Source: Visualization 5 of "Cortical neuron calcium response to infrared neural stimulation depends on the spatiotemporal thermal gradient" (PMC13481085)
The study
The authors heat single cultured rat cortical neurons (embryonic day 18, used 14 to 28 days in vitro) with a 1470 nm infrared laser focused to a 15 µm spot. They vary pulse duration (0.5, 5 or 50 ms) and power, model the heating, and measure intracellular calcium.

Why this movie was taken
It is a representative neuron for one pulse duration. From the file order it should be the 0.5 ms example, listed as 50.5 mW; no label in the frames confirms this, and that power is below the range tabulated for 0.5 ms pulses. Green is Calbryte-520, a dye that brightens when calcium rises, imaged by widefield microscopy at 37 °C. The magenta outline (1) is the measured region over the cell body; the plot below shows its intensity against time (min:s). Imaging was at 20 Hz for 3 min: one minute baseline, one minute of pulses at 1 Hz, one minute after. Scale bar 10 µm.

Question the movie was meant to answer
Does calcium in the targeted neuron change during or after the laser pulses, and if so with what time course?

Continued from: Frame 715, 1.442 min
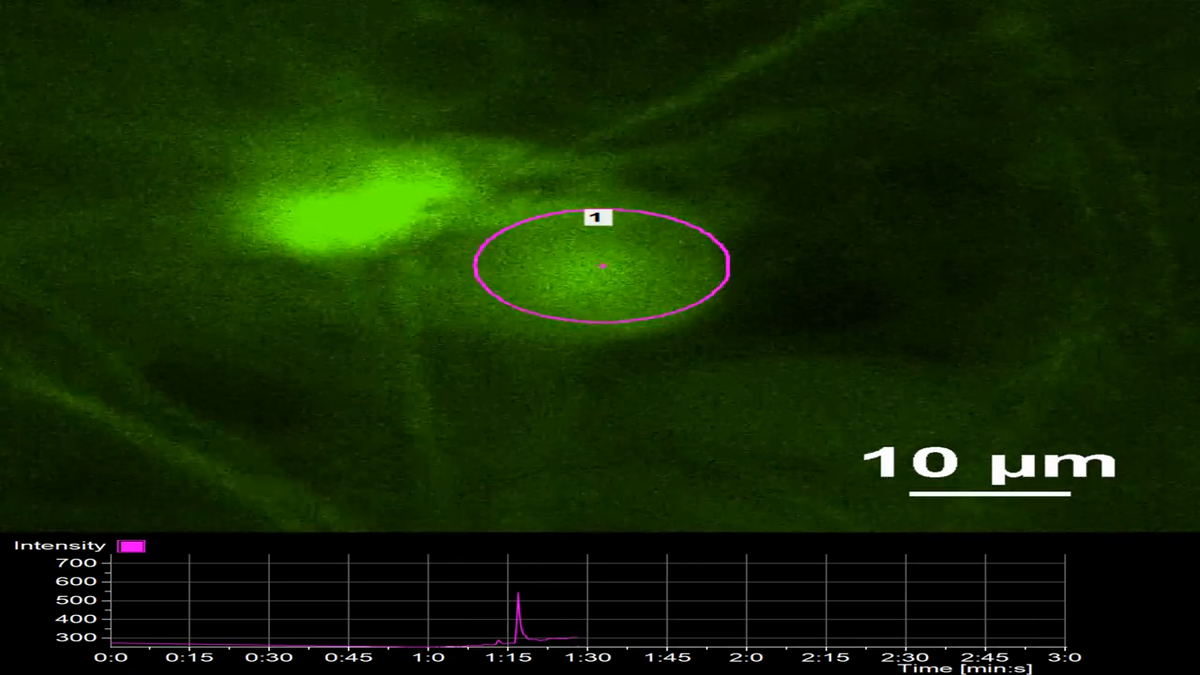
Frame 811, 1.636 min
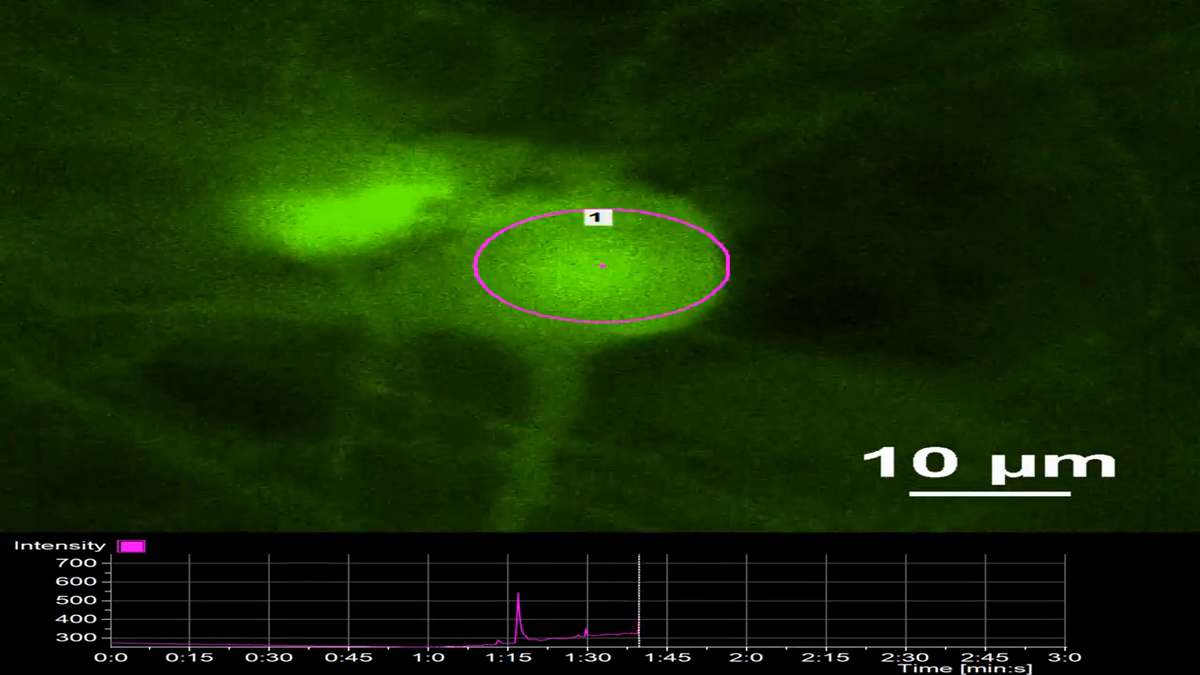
The targeted neuron is firing again, about 23 s after its large burst and from a higher calcium baseline. Calbryte-520 in its soma gives a brief small transient near 1:30, creeps from just above 300 to about 325, then jumps to nearly 390 at 1:40. The small transient stays in the middle of the soma, like the one at 1:13, and no process of the target lights with it, so it may be local release. The jump is different: the thick process and the same radiating neurites as in the first burst light up, so spikes again probably opened voltage-gated channels beyond the heated spot. After about 40 scheduled pulses only a few visible transients have occurred, so heat more likely brings the cell nearer threshold than drives it pulse by pulse.

The slow climb, still centred in the soma, suggests entry or store release outpaces clearance. Glow from the neighbour does not explain it, because that cell's saturated area shrinks by about two fifths while the target rises. The neighbour is apparently beginning to clear its calcium and does not surge with the target, which argues against a burst shared by both. Other neurons' processes flash several times here, mostly without a response in the target.

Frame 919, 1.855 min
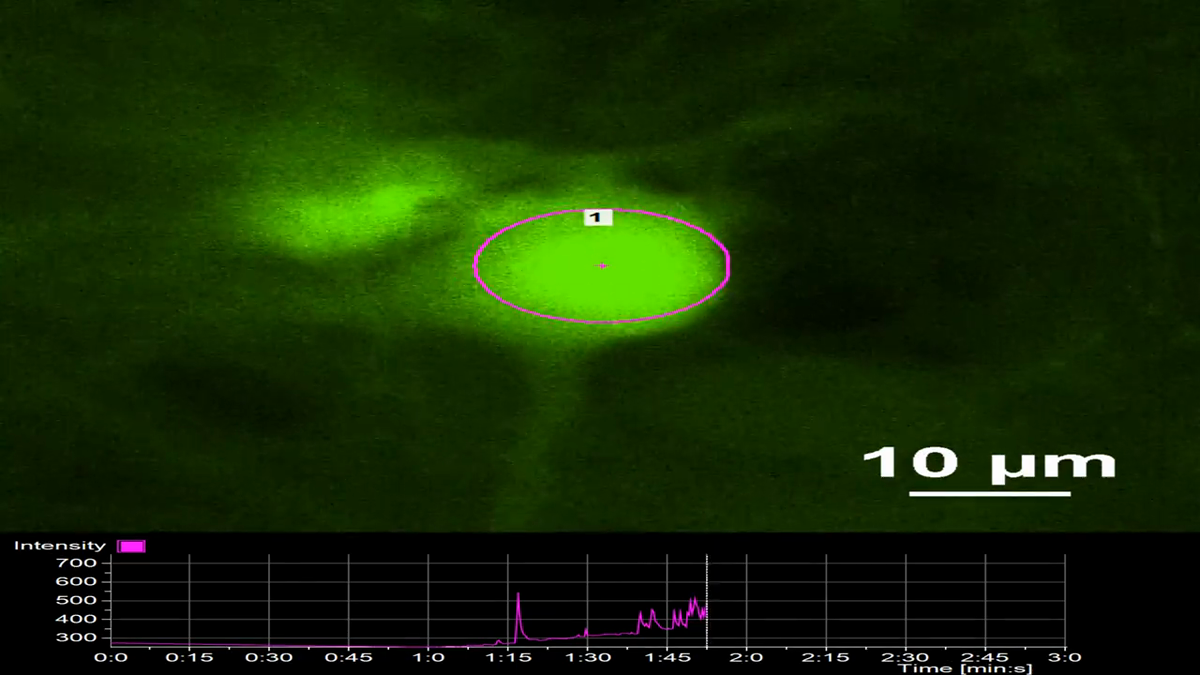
The targeted neuron has shifted from isolated bursts to repeated firing, and calcium is accumulating in its soma. The 1:40 burst climbs past the 390 in the last note to about 430, another follows near 1:43, and after a few quieter seconds several transients crowd together, reaching about 510 by 1:50. The signal between them rises from about 325 to 350, then stays above 400, so each new entry probably arrives before pumps, exchangers and mitochondria clear the last. The soma's core stays bright longest, and the thick process fades between bursts and lights up again with the latest ones, which supports spikes spreading beyond the heated spot.

Some late transients are about a second apart, so pulses may now be triggering firing, but the gap near 1:45 argues against strict locking. Heat from so small a spot probably dissipates between pulses, so the build-up may lie in excitability or calcium handling, though slow bulk warming is possible. The neighbour keeps clearing its calcium, so neither its glow nor a burst shared with it explains the rise.

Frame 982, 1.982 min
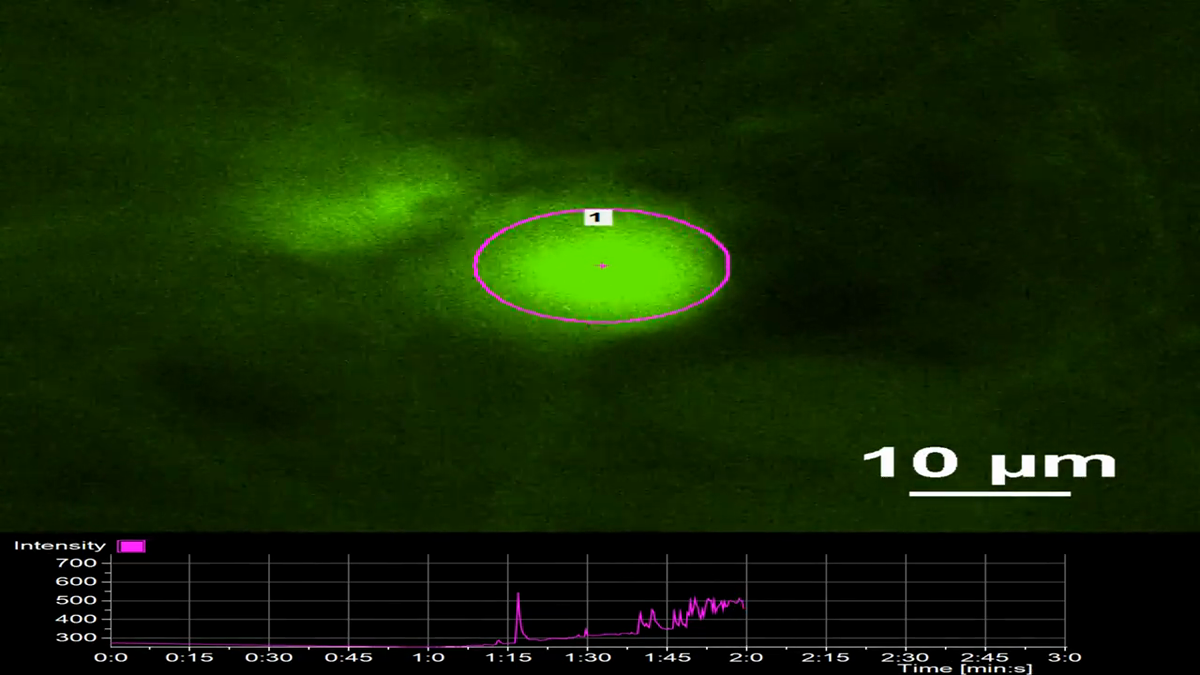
The targeted neuron ends the scheduled pulse minute with calcium held high, its closely spaced transients merging into a ragged plateau. Calbryte-520 in the soma still peaks near 500 to 510, but the troughs rise from roughly 400 to about 470. Each entry now starts from a larger residual load, and entry and clearance are probably nearing balance. The dye is not the ceiling, since the first burst reached 540.

The thick process fades and relights, clearly near 1:58, while the soma stays bright. Repeated spiking therefore still fits better than a steady membrane leak alone, though heat-induced leak, store release or slowed mitochondrial and pump clearance could raise the floor. The ripples are too irregular and crowded to assign to single pulses.

The neighbour continues to dim, so it is not driving the plateau. At about 2:00 the soma drops to roughly 455, no more than earlier dips; the pulse-free minute will show whether the high calcium depends on continued heating.

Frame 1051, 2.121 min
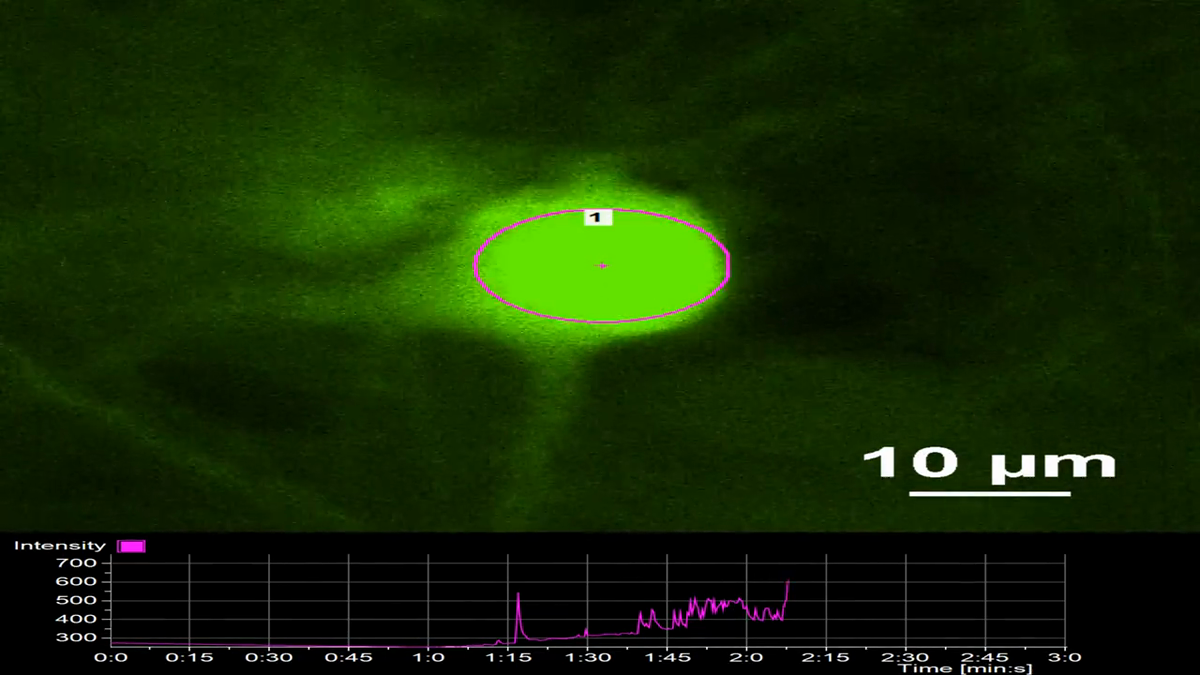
The targeted neuron keeps firing after the scheduled pulses end and now gives its largest calcium transient yet. Calbryte-520 in its soma first falls from the plateau to about 400 within roughly 2 s of 2:00. Because it stays mostly near there, unlike the earlier brief dips, pulses may have been supporting part of the plateau. Clearance is evidently still working, but 400 is far above the 250 before stimulation.

Smaller transients follow every second or two, one near 2:03 lighting the thick process and the same radiating neurites as in the first burst. Around 2:07 the signal leaps to about 600, past the first burst's 540, and the soma and thick process brighten together, so spike-driven entry remains likely, perhaps amplified by ER release. Heat from the last brief pulse has probably dissipated by now, which points to lasting excitability, synaptic drive or a calcium-handling disturbance. Fine processes belonging to other neurons flash about when the leap begins and again as it grows, so synaptic drive deserves weight this time, though such flashes often pass without a response. The neighbour keeps dimming. The trace is still rising, so recovery cannot be judged yet.

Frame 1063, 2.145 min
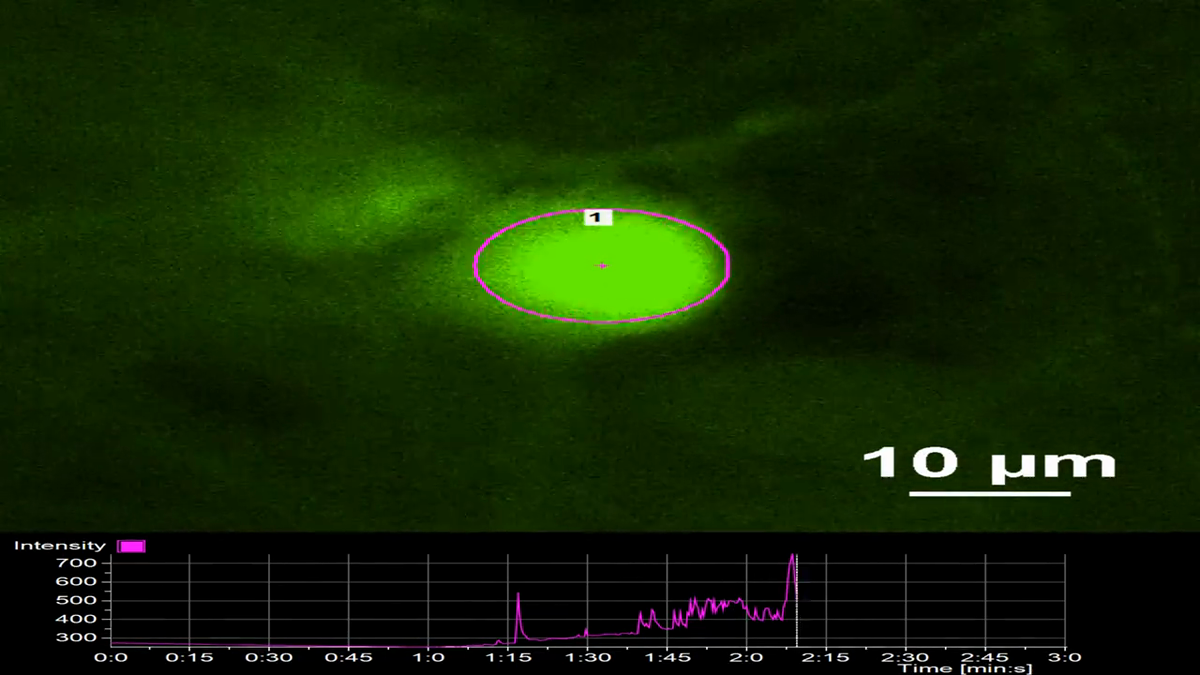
The targeted neuron reaches the top of its calcium transient and then quickly clears much of it, so the 600 in the last note was only part of the upstroke. Calbryte-520 in the soma climbs to about 750, the top of the plot, near 2:08, then falls to roughly 500 within about a second. Entry has probably stopped abruptly as firing ended, leaving buffers, pumps and mitochondria to lower calcium. Such a fast fall argues against a large, persistent membrane leak.

The thick process stays lit for most of a second near the peak, then fades over two samples while the soma is still bright, and the soma's edge dims before its core, as after the first burst. Sustained spiking into the process is therefore likely. The event comes about 8 s after the last scheduled pulse, and the neighbour barely changes, so lasting excitability or synaptic drive fits better than a direct response to heating. Fine processes of other neurons flash twice around the peak, which favours some network participation without proving it. Whether calcium falls below the roughly 400 pre-burst level is still open.

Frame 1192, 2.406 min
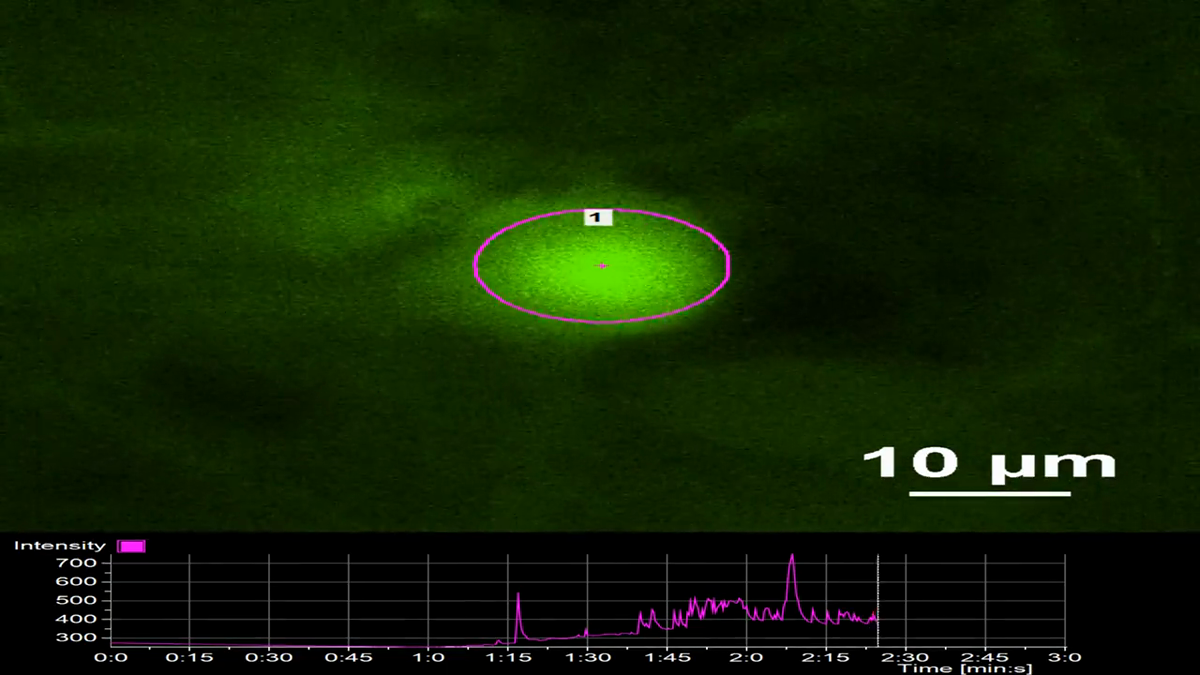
The targeted neuron finishes clearing its largest burst but settles at a raised calcium level instead of returning to rest. Calbryte-520 in its soma falls from about 500 to roughly 385 by 2:12, answering the open question: calcium dips only slightly below the pre-burst 400 and stays far above the 250 before stimulation. Because this big load clears within a few seconds, pumps and buffers are evidently still working. A floor near 380 to 400 therefore suggests continuing entry or store release matched by clearance, though slow mitochondrial release could contribute.

The neuron is still firing up to 25 s after the last scheduled pulse. Transients reaching about 430 to 450 follow one another every one to three seconds, and with many of them, clearly near 2:12, 2:15, 2:17 and 2:20, the thick process and thinner neurites flash along with the soma and go dark again within a third of a second. Spikes therefore continue to spread through the cell, and their repeated entry could itself hold the floor up. Persistent depolarisation, synaptic drive or a small lasting leak could sustain the firing. The neighbour pauses, then resumes dimming towards rest, so the prolonged elevation is not shared by it.

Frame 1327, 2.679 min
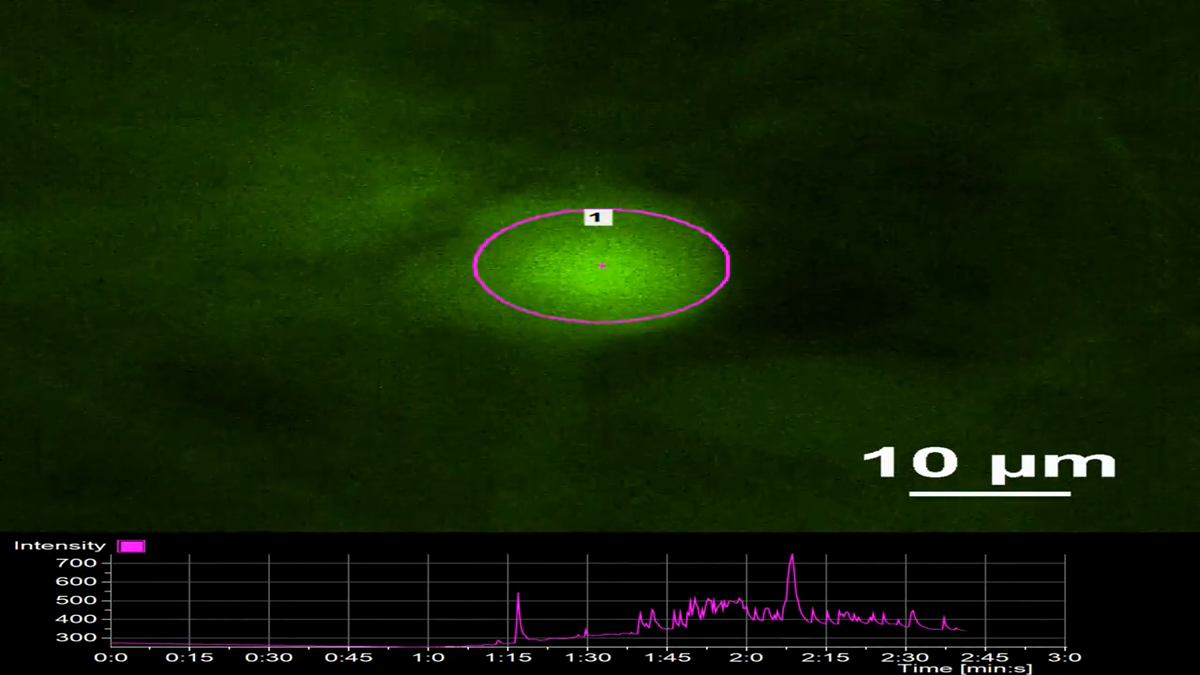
The targeted neuron is now recovering: its firing becomes sparser and its calcium floor starts to fall. Calbryte-520 in the soma holds near 380 while transients come near 2:26 and 2:28, gives a longer one to roughly 445 near 2:31, then settles at about 350. After one brief rise to just above 400 near 2:37, it eases to roughly 340 by 2:41. Baseline bleaching would remove only about 5 units over this interval, so most of the decline is probably real clearance.

The floor falls as transients thin out, which suggests that frequent bursts helped sustain it, although a heat-induced leak that is slowly sealing, or mitochondria finishing their calcium release, would look similar. A fixed, permanent leak is now less likely. The thick process lights strongly at 2:26, weakly at 2:28 and 2:31, and not visibly at 2:37, so spiking probably reaches it less and less. A nearby neuron's cell body flashes once during the 2:31 transient, a possible sign of shared synaptic drive but only one coincidence. About 40 s after the last scheduled pulse, calcium is still well above the 250 before stimulation, so recovery is under way but incomplete.

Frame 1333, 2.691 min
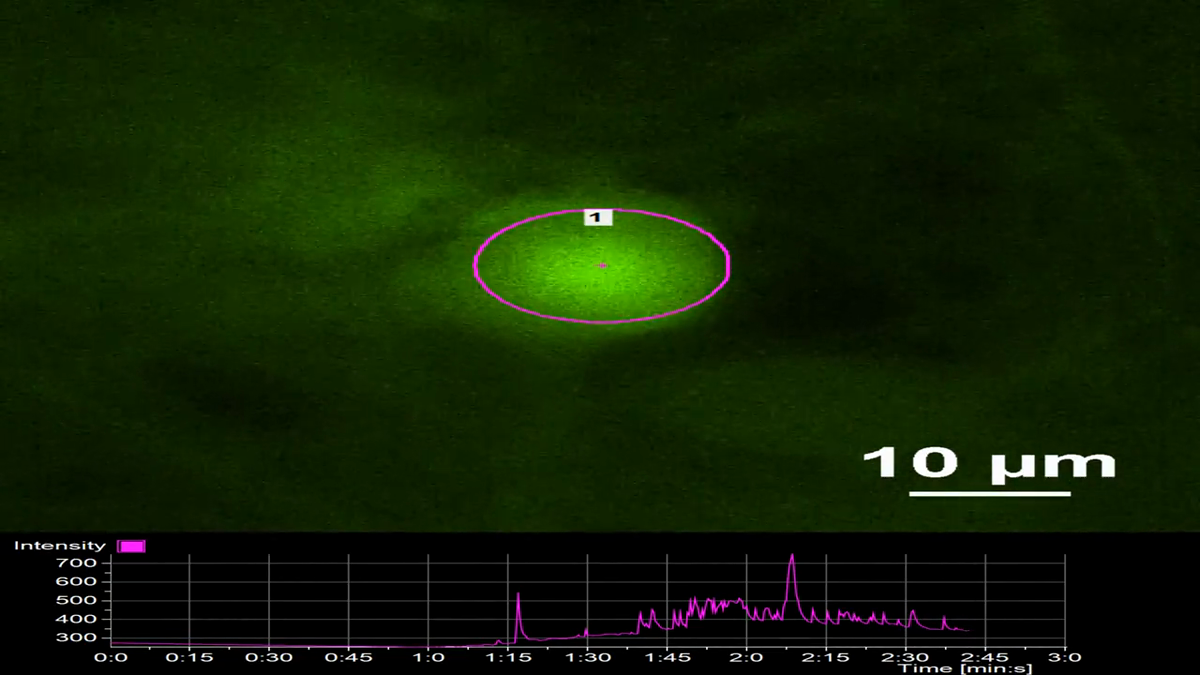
The targeted neuron does not visibly change over these 0.7 s: Calbryte-520 in its soma stays near 340, with no new transient, and the bright core keeps its shape. The neuron is probably between bursts, with a small residual entry or slow mitochondrial release nearly balanced by clearance. Calcium therefore remains well above the 250 before stimulation about 41 s after the last scheduled pulse, although so short a stretch cannot show whether recovery has stalled.

Fine processes of other neurons flash and go dark within about half a second, in one of the patterns seen before the pulses, while the target and the neighbour hold steady. The network is probably still firing spontaneously, and this event does not recruit the target even though its calcium is raised.

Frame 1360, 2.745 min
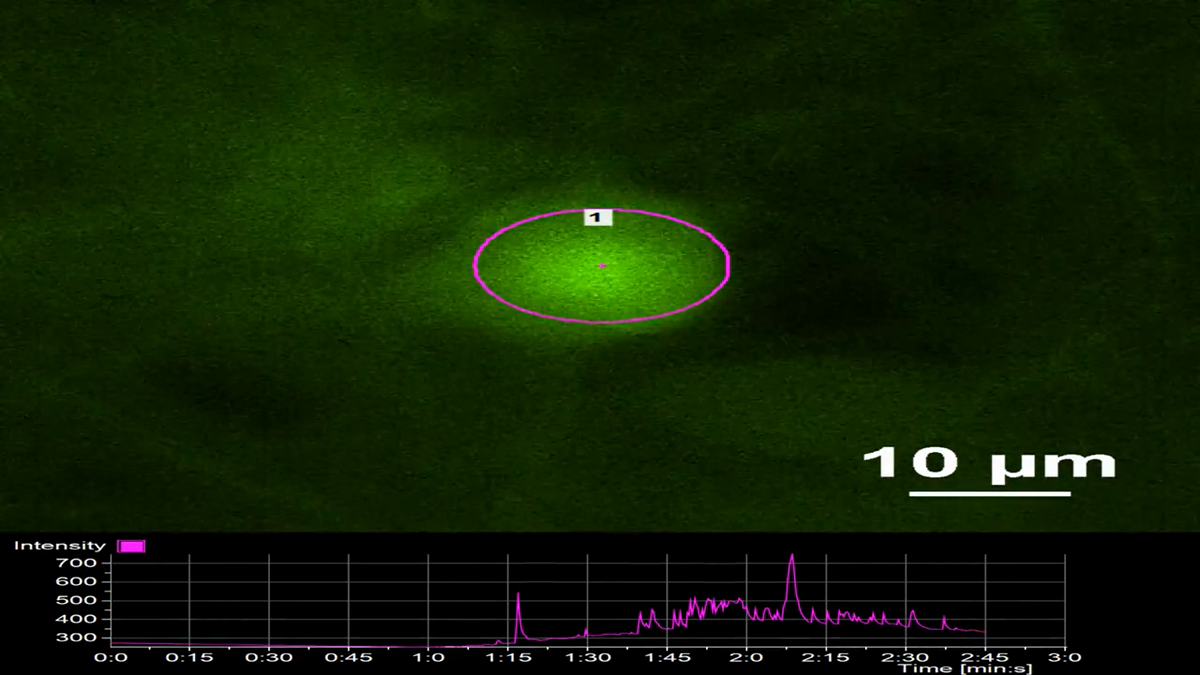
The targeted neuron continues its slow recovery without firing a visible burst. Calbryte-520 in its soma eases from about 340 to just above 330 by 2:45, slightly more than baseline bleaching would remove in 3 s, so clearance probably still exceeds entry by a small margin. This weakly answers the last note's open question: recovery has slowed but does not appear to have stalled.

The trace has now run about 8 s since the 2:37 transient without another clear one, a longer gap than the few seconds between transients just after stimulation. Calcium keeps sinking through this quiet stretch, which fits a floor held up partly by the earlier bursts. Its slowness suggests a remaining source, such as gradual mitochondrial release or a small residual leak, because the same cell cleared its large bursts within seconds. The soma still glows well above its pre-stimulation level, while the neighbour stays dim with no new surge.

